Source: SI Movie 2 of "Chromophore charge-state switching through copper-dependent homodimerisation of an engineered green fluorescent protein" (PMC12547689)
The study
The authors engineer a green fluorescent protein (superfolder GFP with H148C and V206F, called GFP-diS2), fuse it to a leucine zipper that holds two copies together (GFP-diS2-ZIP), and test it as a genetically encoded copper sensor in vitro and in bacteria.

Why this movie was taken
It accompanies the single-cell imaging. Live E. coli induced with IPTG to make GFP-diS2-ZIP were mixed with 1 mM CuSO4, put under a coverslip and imaged by widefield epifluorescence (20x objective). The chromophore has a neutral form excited near 400 nm and a charged form excited near 490 nm. Both channels record the same emission (about 525 nm), excited at 402 or 490 nm; their ratio is the readout. Green and red are display colours, apparently an overlay of the two channels; which is which is not stated. One panel, apparently a strongly enlarged view; no labels, clock or scale bar. Methods give one image pair every 10 s for 75 timepoints (about 12 min), starting some minutes after copper addition; how movie frames map to these is unclear.

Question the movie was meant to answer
Does the fluorescence under each excitation change over time in individual bacteria after copper is added, and does cell appearance change?

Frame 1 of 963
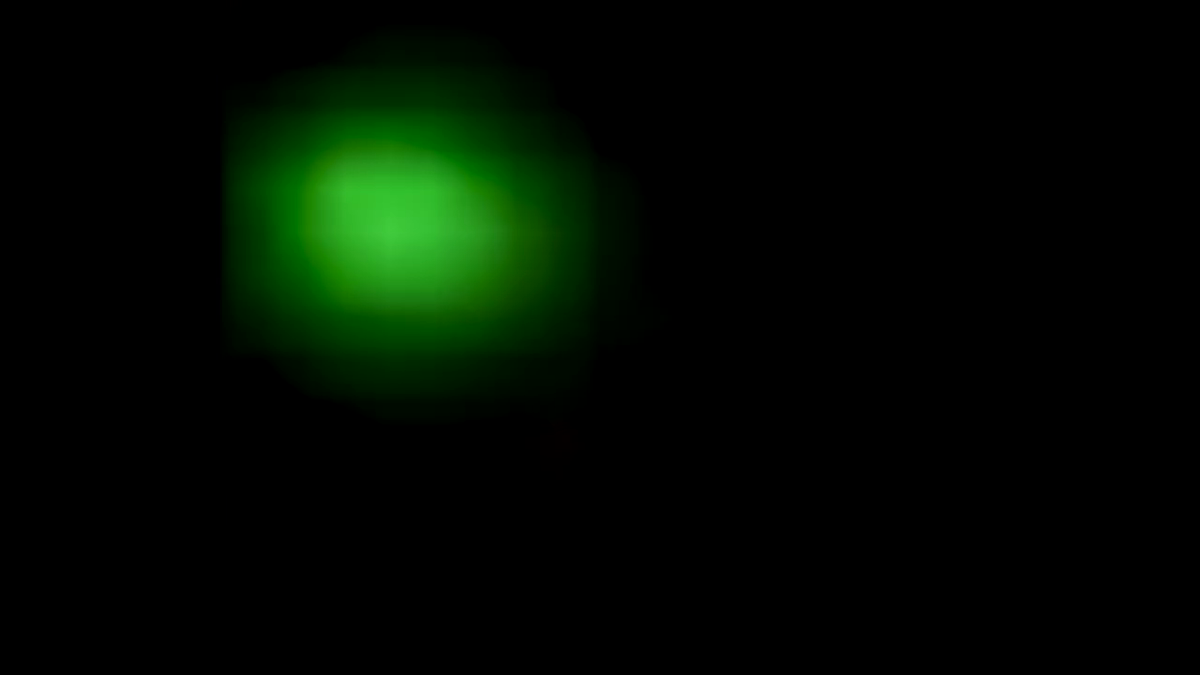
The likely subject is a single *E. coli* cell, or a few unresolved cells, filled with GFP-diS2-ZIP made after IPTG induction. The leucine zipper pairs two GFP barrels, placing residues 148 and 206 probably near the contact between them. In ordinary GFP, His148 takes part in the network that sets the balance between neutral and charged chromophore, and changing residue 148 of superfolder GFP can tip it strongly (PMC5355941). With cysteine there, the balance can become sensitive to what happens at that site. Copper could bind near the thiols, promote their oxidation into a disulfide, or quench the chromophore directly. A shift between forms would move the two excitation channels in opposite directions, whereas quenching or protein loss could dim both.

In other work, copper crosses the *E. coli* outer membrane largely through porins, is reduced to Cu(I) mainly in the cytoplasm (PMC12589874), and is pumped out by CopA and the Cus system. In rich medium, wild-type growth is little affected until about 2.5 mM (PMC6747150), so 1 mM may load that defence without overwhelming it.

The cell still holds abundant mature sensor, seen as one compact bright source against dark surroundings, so the envelope is probably retaining it. Nothing yet says which excitation is shown, so the two forms cannot be compared. Copper was added minutes earlier, so this is not an untreated baseline.

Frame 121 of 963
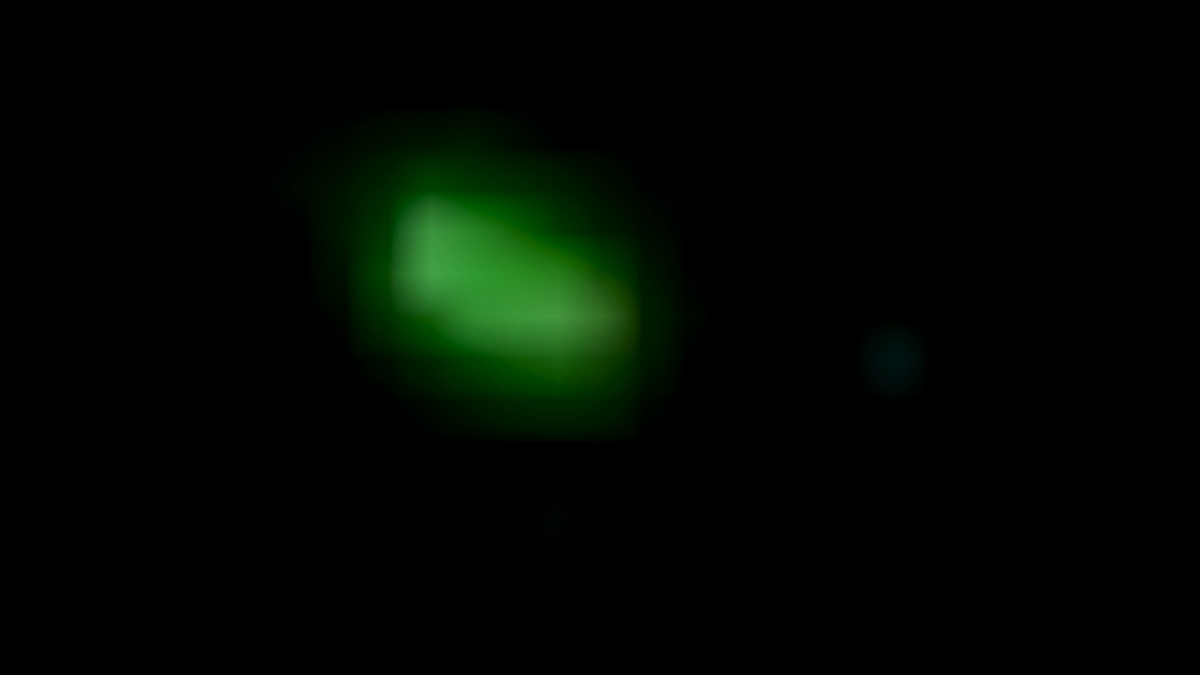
The bacterium's neutral-form GFP-diS2-ZIP signal first rises by about a third, over roughly 40 s, then falls to about half of that peak. The caption reads 402 nm excitation, so this passage reports the neutral form alone. Copper is unlikely to create neutral chromophore briefly and then remove it. More probably the cell settles or tips toward the focal plane, which would gather its light, and the true loss of neutral signal becomes visible once that gain is over.

The cell's rounded glow resolves into a short, slanted rod whose tilt shifts back and forth, as expected if a loosely held cell is jostled by Brownian motion. Late in the interval a notch briefly divides it into two lobes, so a constricted cell or two unresolved neighbours remain possible.

Each image lasts about four movie frames, giving 75 images for this passage, so these frames span about 4.7 min at the stated 10 s spacing. The decline could reflect copper quenching, conversion to the charged form or bleaching; only the 490 nm signal could separate the first two. The sensor stays confined to the rod, with no visible sign of lysis.

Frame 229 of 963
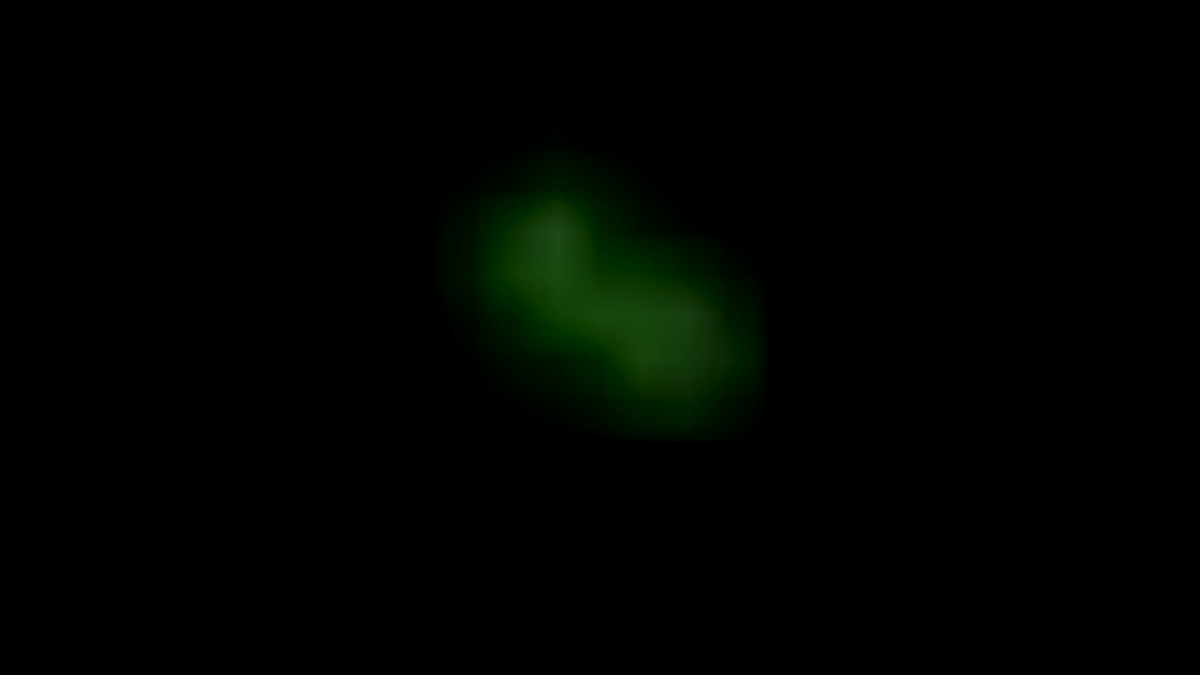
The bacterium loses most of its remaining neutral-form GFP-diS2-ZIP signal, falling by a little over 60% in about 4 min. The loss is fastest for the first two to three minutes, roughly a quarter of what is left per minute, then slows to about 15% per minute. Both ends of the cell darken together, which fits a process acting on sensor throughout the cytoplasm: copper quenching the chromophore, copper or thiol oxidation shifting it toward the charged form, or photobleaching by repeated 402 nm exposure. All three can decay this way, and the 490 nm signal and an untreated control are needed to separate them.

The rod repeatedly shows two lobes joined by a narrower waist, as it did briefly before, so it is probably a cell near division or two daughters still attached. The waist comes and goes as the body rocks, so it need not be new constriction. At this coarse sampling, two touching cells remain possible. The pair drifts and tilts slightly. No burst is visible, though slow leakage would be diluted unseen.

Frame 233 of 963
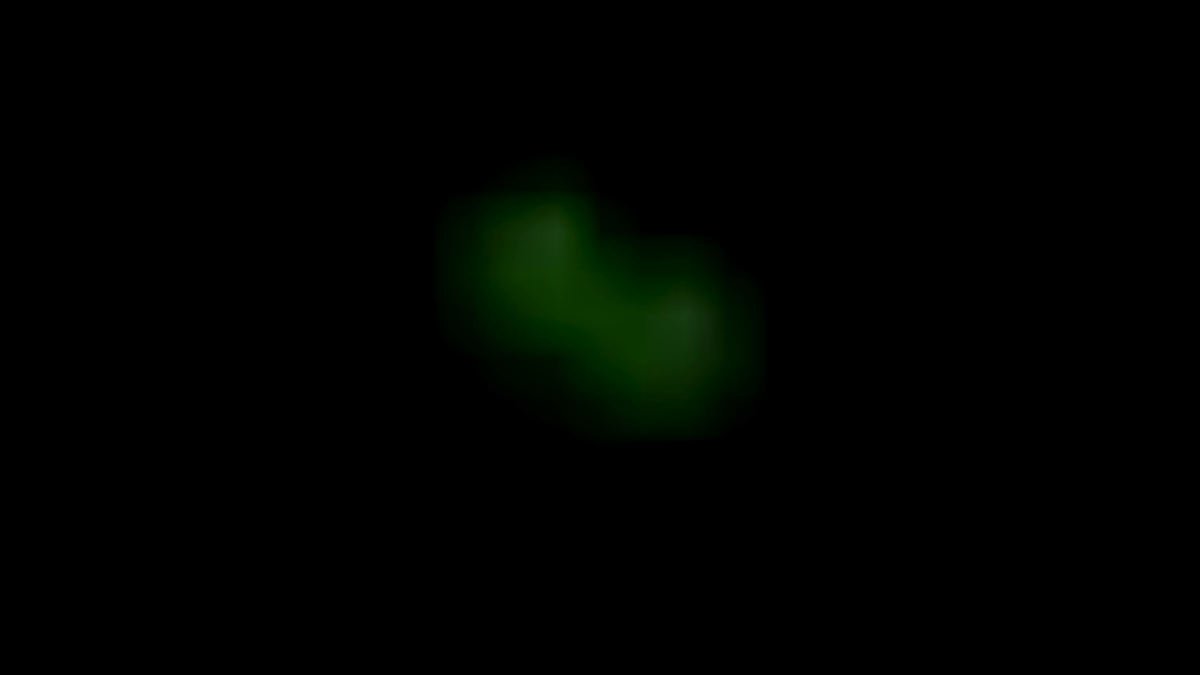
The bacterium, or attached pair, still holds its sensor in two lobes, and its neutral-form GFP-diS2-ZIP signal dips by about 15%. These frames are one 10 s step apart. Successive images at this stage scatter by about 9%, so a single dip this size is only weakly distinguishable from that scatter. It is more likely the slow decline plus a small tilt or focus change than a fresh phase of copper response. Both lobes dim together and stay in nearly the same place, so the loss still looks cell-wide, with no burst or one-sided leak.

The bridge between the lobes dims in step with them, so it gives no new evidence for or against two daughters. Division would not progress visibly in so short a time. Whether the charged form gains what the neutral form loses remains open.

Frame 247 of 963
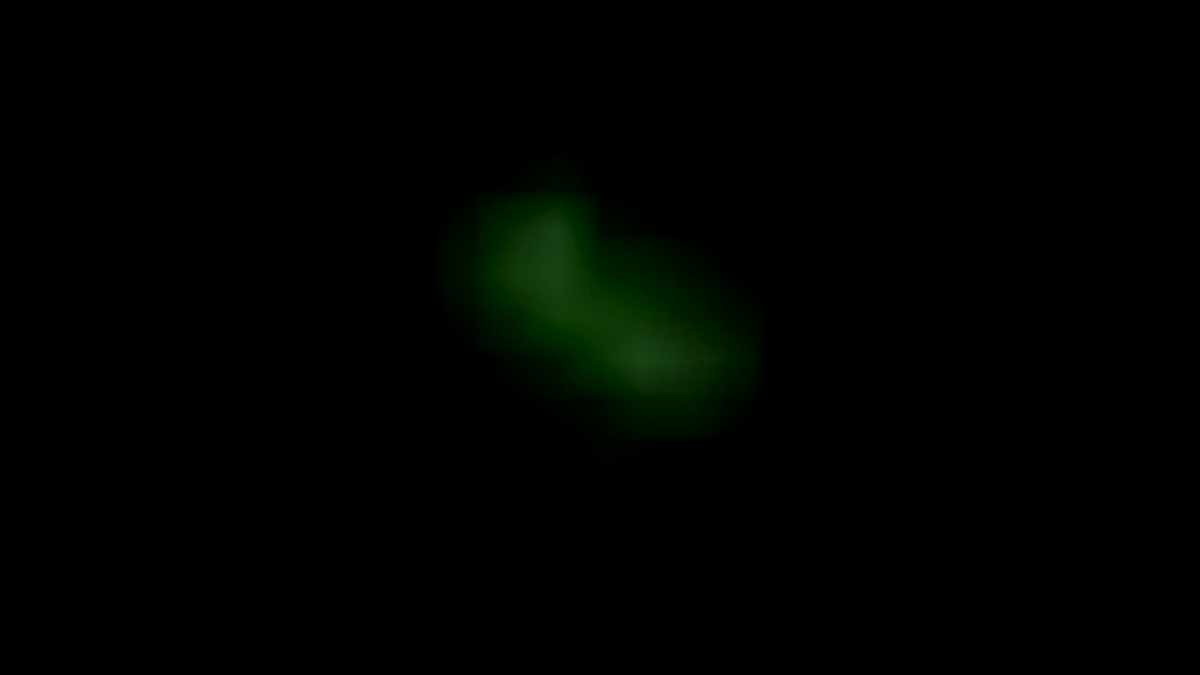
The bacterium, or attached pair, keeps most of its remaining neutral-form GFP-diS2-ZIP signal over about 30 s, with a change of only about 8%. That is what the slow decline of the preceding minute would remove in this time, and it is also within the scatter between images, so a plateau cannot be told from continued loss. The sensor may be nearing a balance between its copper-affected and unaffected states, or a slower-bleaching fraction may remain, but nothing here requires either.

The lobes rock slightly against each other, one shifting outward and back while the other's peak moves toward the waist. Brownian jostling probably causes this, and such coarse pixels exaggerate it. The connecting signal persists, so nothing shows the halves separating, and the sensor remains confined with no sign of a burst.

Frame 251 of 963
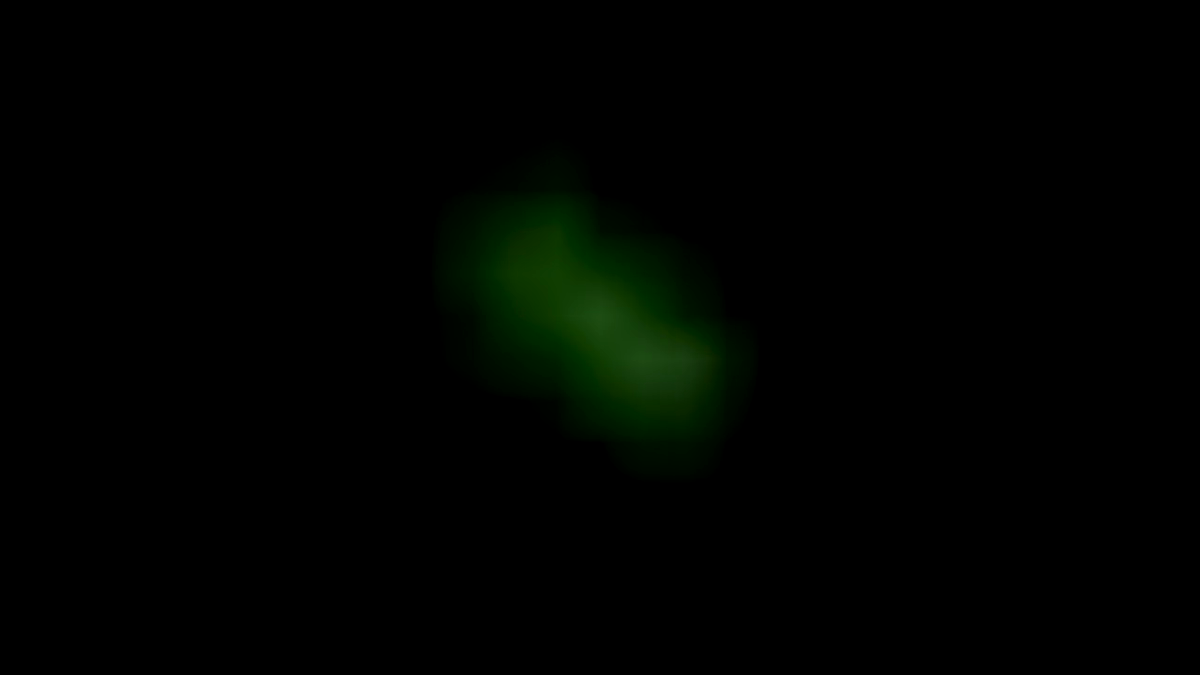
The bacterium's total neutral-form GFP-diS2-ZIP signal rises by nearly a fifth in one 10 s step, and the light is redistributed: one lobe changes little while the former waist brightens by about a third, so the two lobes merge into an almost continuous slanted rod. Copper chemistry would not be expected to restore neutral sensor this quickly or move it toward mid-cell. In other work, GFP diffuses through *E. coli* cytoplasm at about 3–14 µm²/s (PMC3182251), fast enough to cross a cell within seconds, so a soluble dimer should stay evenly mixed unless a septum blocks it. The cell is more likely tilting so that its middle comes better into focus, and with so little light left, noise across a few enlarged pixels contributes.

The filled waist weakens my earlier reading of daughters or touching cells, because a real constriction should not vanish in one step, but an unfavourable tilt could hide it. A single undivided rod and an attached pair both remain possible. No burst is visible.

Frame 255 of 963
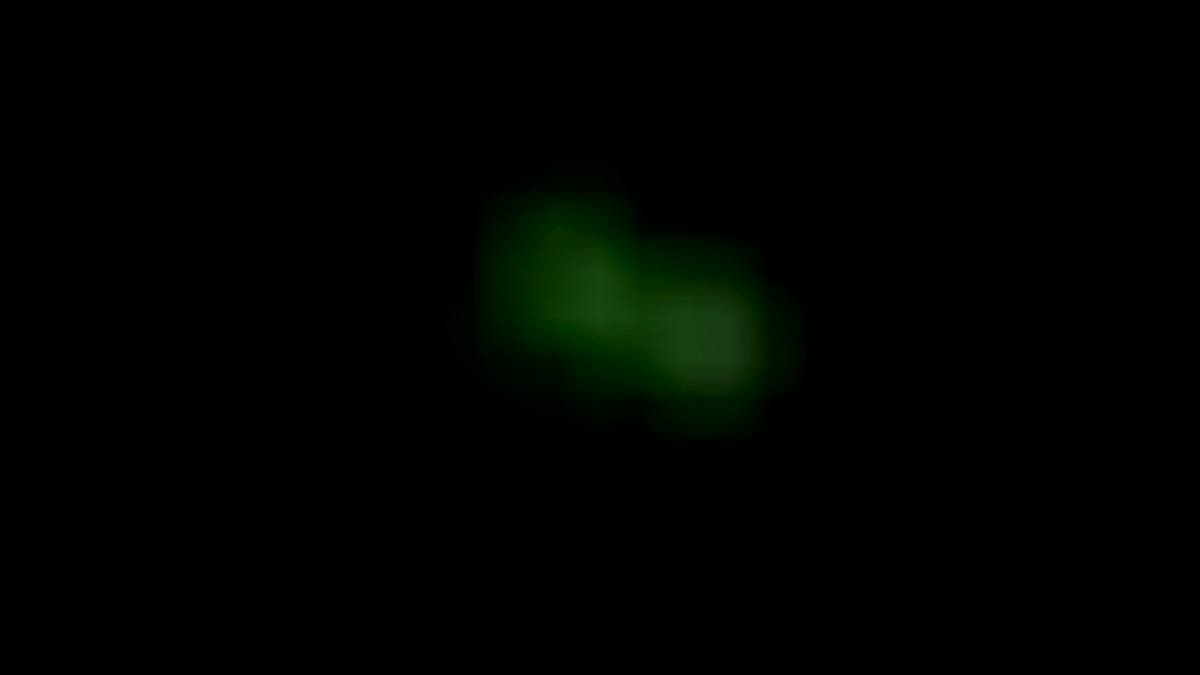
The bacterium, or attached pair, is moving as a unit while its neutral-form GFP-diS2-ZIP signal stays about the same. Both ends shift the same way by less than one lobe's width, and the long axis swings to a flatter angle. That fits a loosely held cell carried by Brownian motion or slight flow under the coverslip. A small stage shift could explain the displacement but not the turn. Swimming is unlikely, since in other work *E. coli* covers many body lengths in 10 s, though a tethered cell could pivot this way.

Two lobes with a dimmer, still connected waist return. A waist that comes and goes this fast probably reflects how the tilting cell falls across a few coarse pixels, leaving one rod or two cells unresolved. The unchanged total fits a focus-driven recovery that has lasted into this image, and one 10 s step cannot show whether the slow decline has stopped. There is no sign of a burst.

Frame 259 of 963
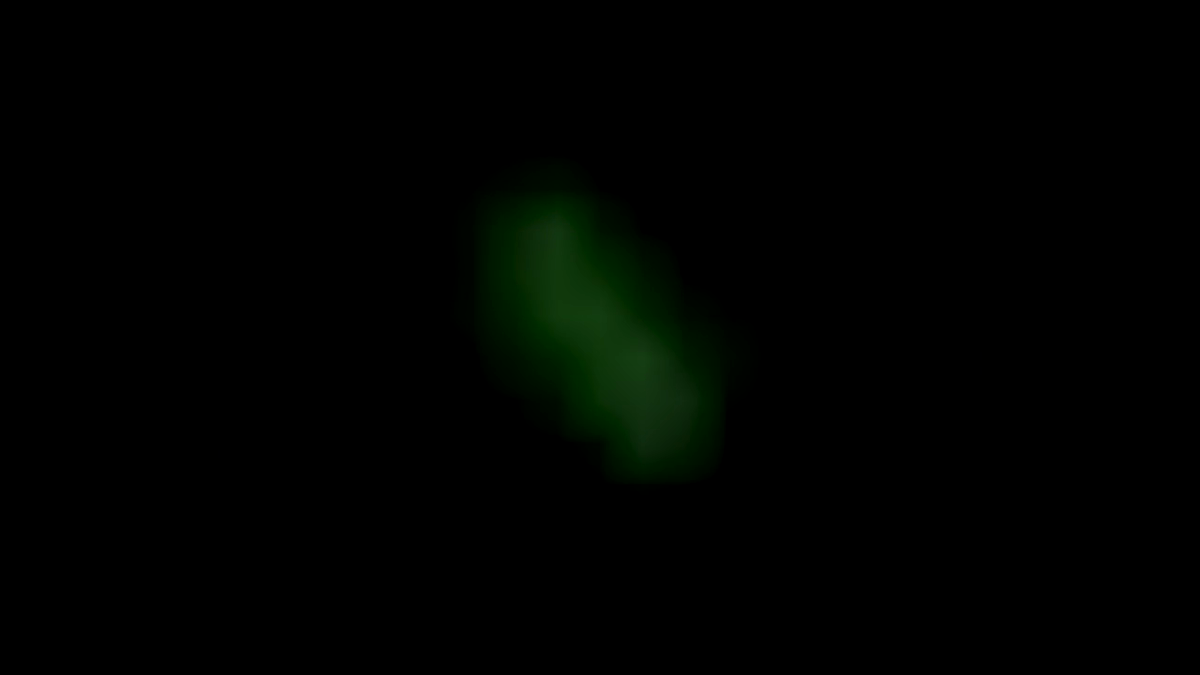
The bacterium, or attached pair, is swinging back to a steep angle and probably lying flatter in the focal plane, while its remaining neutral-form GFP-diS2-ZIP signal changes little overall. The ends move in opposite directions about a middle that shifts only slightly, turning the long axis by roughly a third of a right angle. In other work, free *E. coli* can rotate this far within seconds by Brownian motion, so a loosely held cell needs no motor to do it over one or two timepoints.

The body also looks longer, too abruptly for growth. A tilted rod coming level would lengthen in projection and spread its light thinner, which fits the slightly dimmer peaks; I would not count that dimming as further copper response. The waist fills again, so the signal runs almost continuously end to end, but two aligned cells remain possible. The sensor stays confined, with no sign of a burst.

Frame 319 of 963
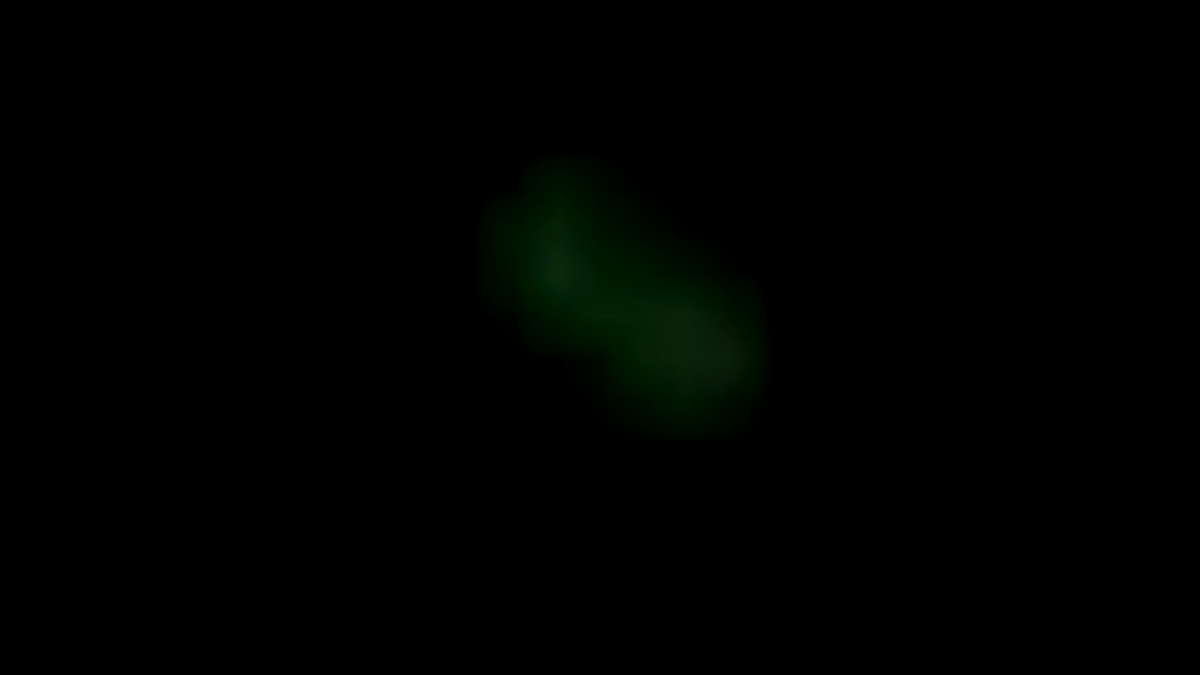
The bacterium, or attached pair, is slowly losing more of its neutral-form GFP-diS2-ZIP signal, by roughly a fifth to a quarter over about 2.3 min. The very last image is dimmer still, but one image at this scatter should not be read as a new drop. The individual lobes flicker along the way, and the downward trend outlasts the flicker at about 15% per minute, much the same pace as just before it. The signal therefore shows no plateau within this passage. Photobleaching of the remaining sensor could produce this tail. So could a gradual rise in copper reaching it: in other work, abundant *E. coli* glutathione is thought to hold part of the cytoplasmic Cu(I) (PMC6747150), and it also helps keep thiols reduced, which would probably slow both copper binding to the sensor and disulfide formation. The 402 nm signal alone cannot separate these.

The body swings early to a flatter angle, then only rocks around it, as if loosely held to the glass. Two lobes repeatedly emerge and merge at similar spacing, with no separation or burst visible.

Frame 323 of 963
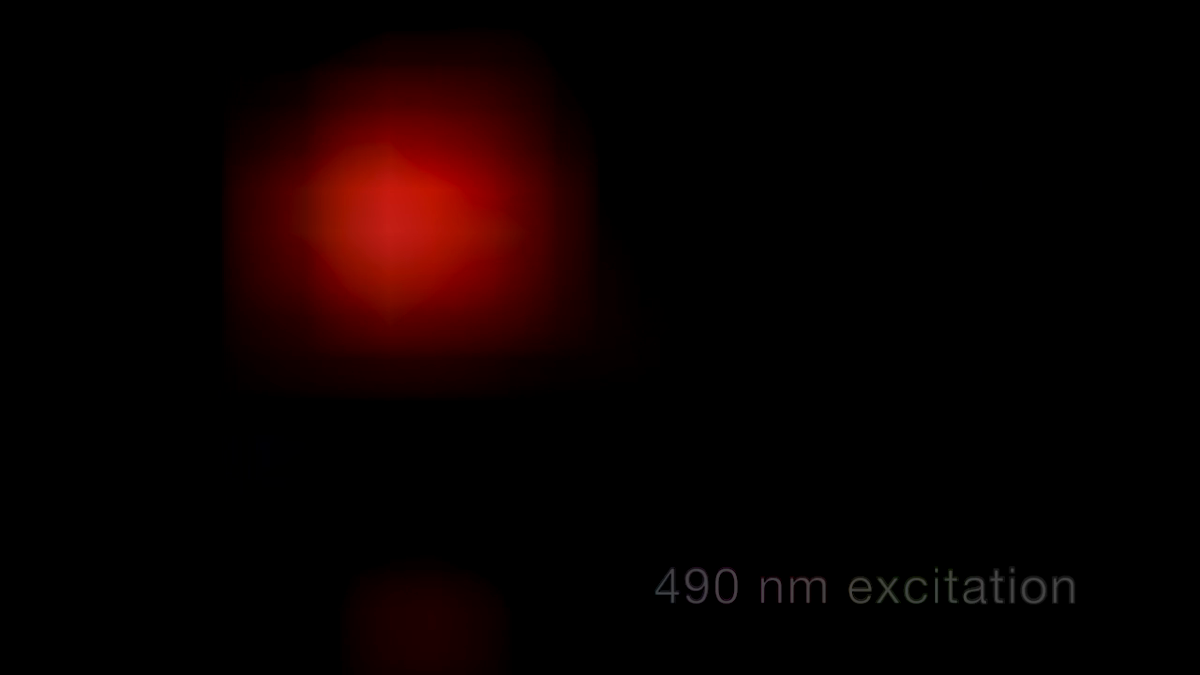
The movie now cuts to GFP-diS2-ZIP's charged chromophore: a new caption reads 490 nm excitation, and one strong, compact source replaces the dim two-lobed body. The bacterium did not brighten or jump in response to copper; this is a second passage. The rounded glow has nearly the same shape and place as the cell at the start of the 402 nm passage, so this is probably the same bacterium with the time series beginning again. A faint second source nearby may be another cell or background.

The charged form is clearly present in this cell, as expected if the sensor holds both forms in balance. Its brightness cannot be set against the earlier 402 nm signal, because exposure and display scaling may differ. What matters next is direction: a rise would favour neutral-to-charged conversion, while a parallel fall would favour quenching, bleaching or sensor loss.

